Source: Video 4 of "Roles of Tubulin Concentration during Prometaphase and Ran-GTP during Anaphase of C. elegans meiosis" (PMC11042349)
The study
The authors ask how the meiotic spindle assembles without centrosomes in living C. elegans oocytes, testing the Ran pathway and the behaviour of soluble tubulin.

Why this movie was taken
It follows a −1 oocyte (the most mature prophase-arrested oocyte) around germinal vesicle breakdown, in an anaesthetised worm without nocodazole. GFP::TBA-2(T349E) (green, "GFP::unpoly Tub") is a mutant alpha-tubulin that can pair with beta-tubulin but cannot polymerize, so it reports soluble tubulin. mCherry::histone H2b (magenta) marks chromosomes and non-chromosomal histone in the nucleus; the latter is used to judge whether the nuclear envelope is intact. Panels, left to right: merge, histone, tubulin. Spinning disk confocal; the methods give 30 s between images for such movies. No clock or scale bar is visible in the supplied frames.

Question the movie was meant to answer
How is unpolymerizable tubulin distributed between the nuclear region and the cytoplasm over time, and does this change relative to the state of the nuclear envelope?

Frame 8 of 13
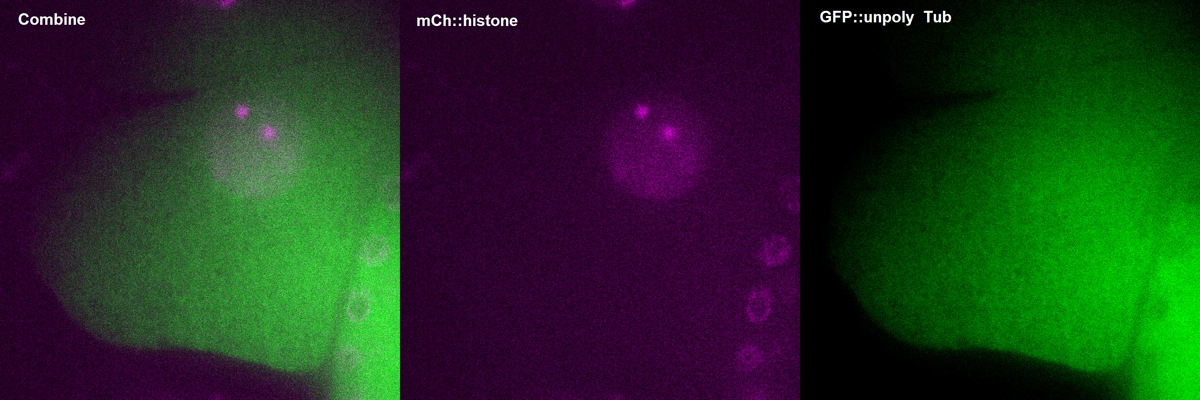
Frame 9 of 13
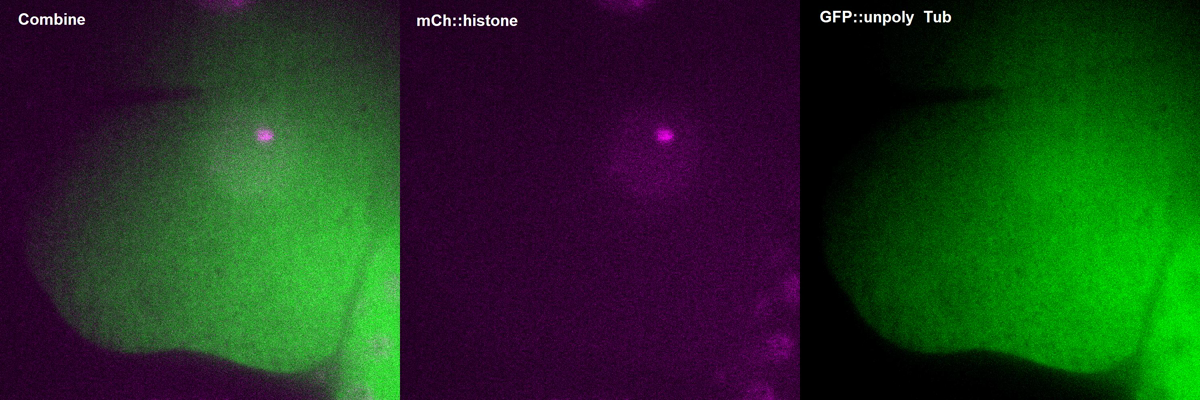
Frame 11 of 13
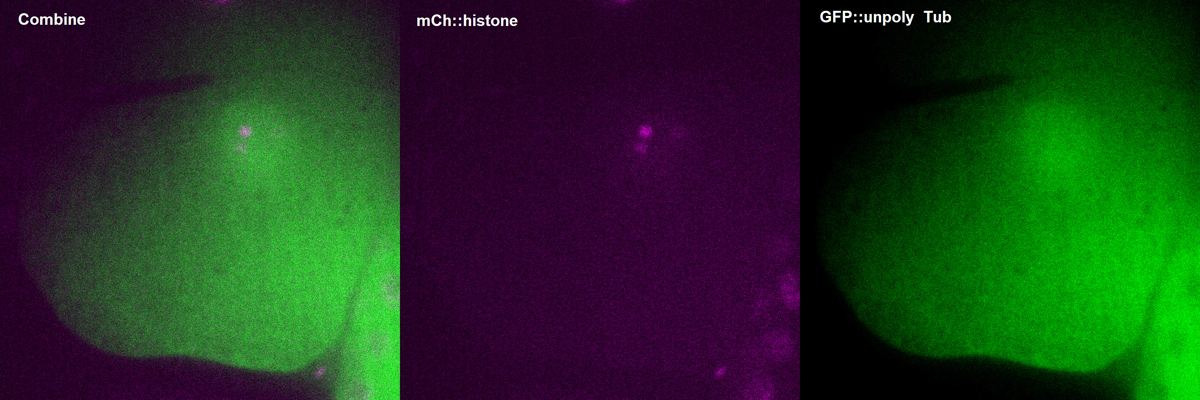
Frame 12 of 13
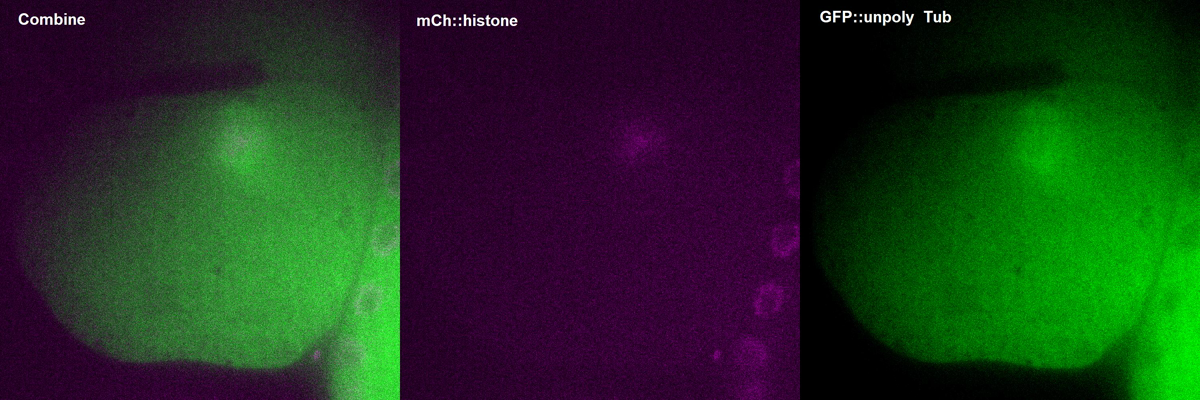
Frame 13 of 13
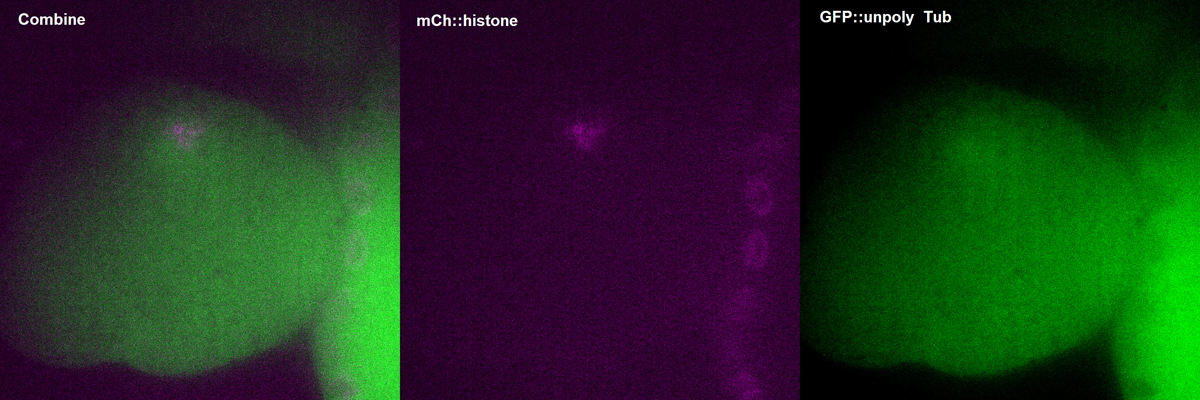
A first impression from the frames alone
Soluble, non-polymerizable tubulin rises above cytoplasmic level as free histone leaves, and keeps rising after the histone is nearly gone. Seen: free histone dims in frames 7–8 and is a faint haze in frame 9, when a weak tubulin excess first appears. The excess grows through frames 10–12, while histone is near background. The opposite directions of the two signals argue against a simple focus effect. Established: free mixing after barrier loss would only equalise tubulin, and T349E tubulin cannot form microtubules. Inference: the old nuclear region either retains soluble tubulin dimers or offers more accessible fluid because organelles are excluded. The growth over about 1.5 min (if 30 s per image) also suggests the partition preference develops after permeabilization, and is not present in full at once.

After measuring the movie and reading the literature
Soluble tubulin builds up where nucleus was
As the worm egg's nucleus becomes leaky, tubulin that cannot form filaments becomes more concentrated in the old nuclear space than in the surrounding cytoplasm and keeps rising after the free histone has left, which the source paper already reports and plots, and a similar-sized inert protein behaves much the same.

When a C. elegans oocyte resumes meiosis, its large nucleus becomes leaky: free histone escapes and cytoplasmic proteins enter. The first reader saw that non-polymerizable tubulin does more than equalise and keeps rising once histone has gone.

What is untested comes first: no movie pairs this tubulin with an inert protein in one oocyte, and none is volumetric, so cause cannot be settled here.

The observation holds in 1 of 1 T349E oocyte. Free-histone excess falls from 81 grey levels in frame 1 to 37, 21, 11, 10 and 10 in frames 8-12. Corrected tubulin ratio is near 1.0 in frames 1-6, 1.09-1.12 in frame 9 and 1.34-1.38 in frame 12; null sites stay at 0.98-1.00, and other rings agree. Frame 8 is borderline. Clipped display levels affect absolute ratios. The frame interval is unsettled: 30 s in the methods, 1 min steps in the plot.

The behaviour is not special to tubulin. The file labelled Video 4 shows GFP::GCN4-pLI, an inert tetramer of similar mass. In that one oocyte it rises from 1.00 to 1.28, or from 0.98 to 1.13 with a stricter background; in one mitotic embryo it is also enriched. A tubulin-specific site is therefore not required, though a small binding component is not excluded, because the paper's mean for T349E is somewhat higher. Exclusion of organelles by surrounding ER is the better account; the paper's organelle areas predict 1.3-1.4-fold. It is incomplete: HALO and a ribosomal protein equalise, and charge variants fail to accumulate normally.

The paper reports this. Fig 4C plots the same probe rising from about 0.93 to 1.20 by +2 min as histone reaches 1.0, N=10. Fig 3D shows soluble tubulin still rising to 7 min in nocodazole, N=7. The published version says the same. The finding is real but not new.

One detail was not found in the passages read. In the GCN4-pLI oocyte the ER-bounded hole shrinks from 60 to 46 px in radius during the late rise. Excess times radius cubed is flat with 18 of 18 ring settings, but those are not independent, and it grows by 29% with a quadratic background. In the T349E oocyte the estimated excess still about doubles between frames 10 and 11 (inferred). Shrinkage as a contributor is thus a lead from one oocyte and one plane, about 20%. Volumetric imaging of ER, inert tetramer and T349E together would decide it.

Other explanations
1. Tubulin binding to a nuclear factor (Hayashi 2012, Metivier 2021, as cited). For: T349E means are slightly above GCN4-pLI. Against: GCN4-pLI accumulates without tubulin sites. About 15% as main cause.
2. Shrinkage of the ER-bounded compartment contributes to the late rise (not exclusive). For: in 1 of 1 oocyte with an ER marker the hole radius falls 60 to 46 px while the ratio rises in 18 of 18 ring settings; excess x R^3 stays flat (last/first 1.01-1.09, CV 0.03-0.06). These settings are not independent. Against: with a quadratic background, excess x R^3 grows by 29%; total content is not conserved, so the space is not sealed; in the T349E oocyte excess x width^3 about doubles between frames 10 and 11 (inferred), so net entry continues. About 20%.
3. Focus or illumination artefact. Against: opposite directions of histone and tubulin, flat null sites, repeat in another strain. About 3%.
4. Incorporation into microtubules. Against: T349E cannot polymerise (cited); the signal is a diffuse ball; the inert tetramer accumulates too. About 2%.

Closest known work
PMC11042349 (source, opened): nearest; same probe, stage, time course, and the organelle-exclusion and charge explanations. Nothing in the handed-in finding is left as new. PMC11222656 (published version, passages opened): same result; a word search for shrink, contract, smaller found no report that shrinkage drives the rise. PMC12495482 (passages opened): same lab; forcing ER into the meiotic spindle widens it; soluble tubulin not measured in the passages read. Hayashi 2012, Yao 2012, Schweizer 2015, Metivier 2021: not opened, known only through the source paper; same kind of enrichment in worm and fly mitosis. Possibly left as new: only the compartment-size observation, 1 oocyte.

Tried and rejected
A linear background gave a false 1.06-1.12 excess before GVBD; quadratic and cubic fits were used. The soft-disc model hit its radius bound in most of frames 1-7 and had nulls up to about 0.13 in size. Histone tracking in the GCN4 movie jumped to chromosomes after frame 24; a first ER-edge tracker lost the hole; a disc search worked except in frames 33 and 35, which are excluded. Constancy of excess x R^3 was re-tested with 18 ring settings and a quadratic fit and is method-dependent, so that claim was narrowed. The mitotic test follows the brightest histone and has no illumination correction, so it is only qualitative. Exact timing was not recoverable. A search for nuclear shrinkage at GVBD found no match, weak evidence of absence.

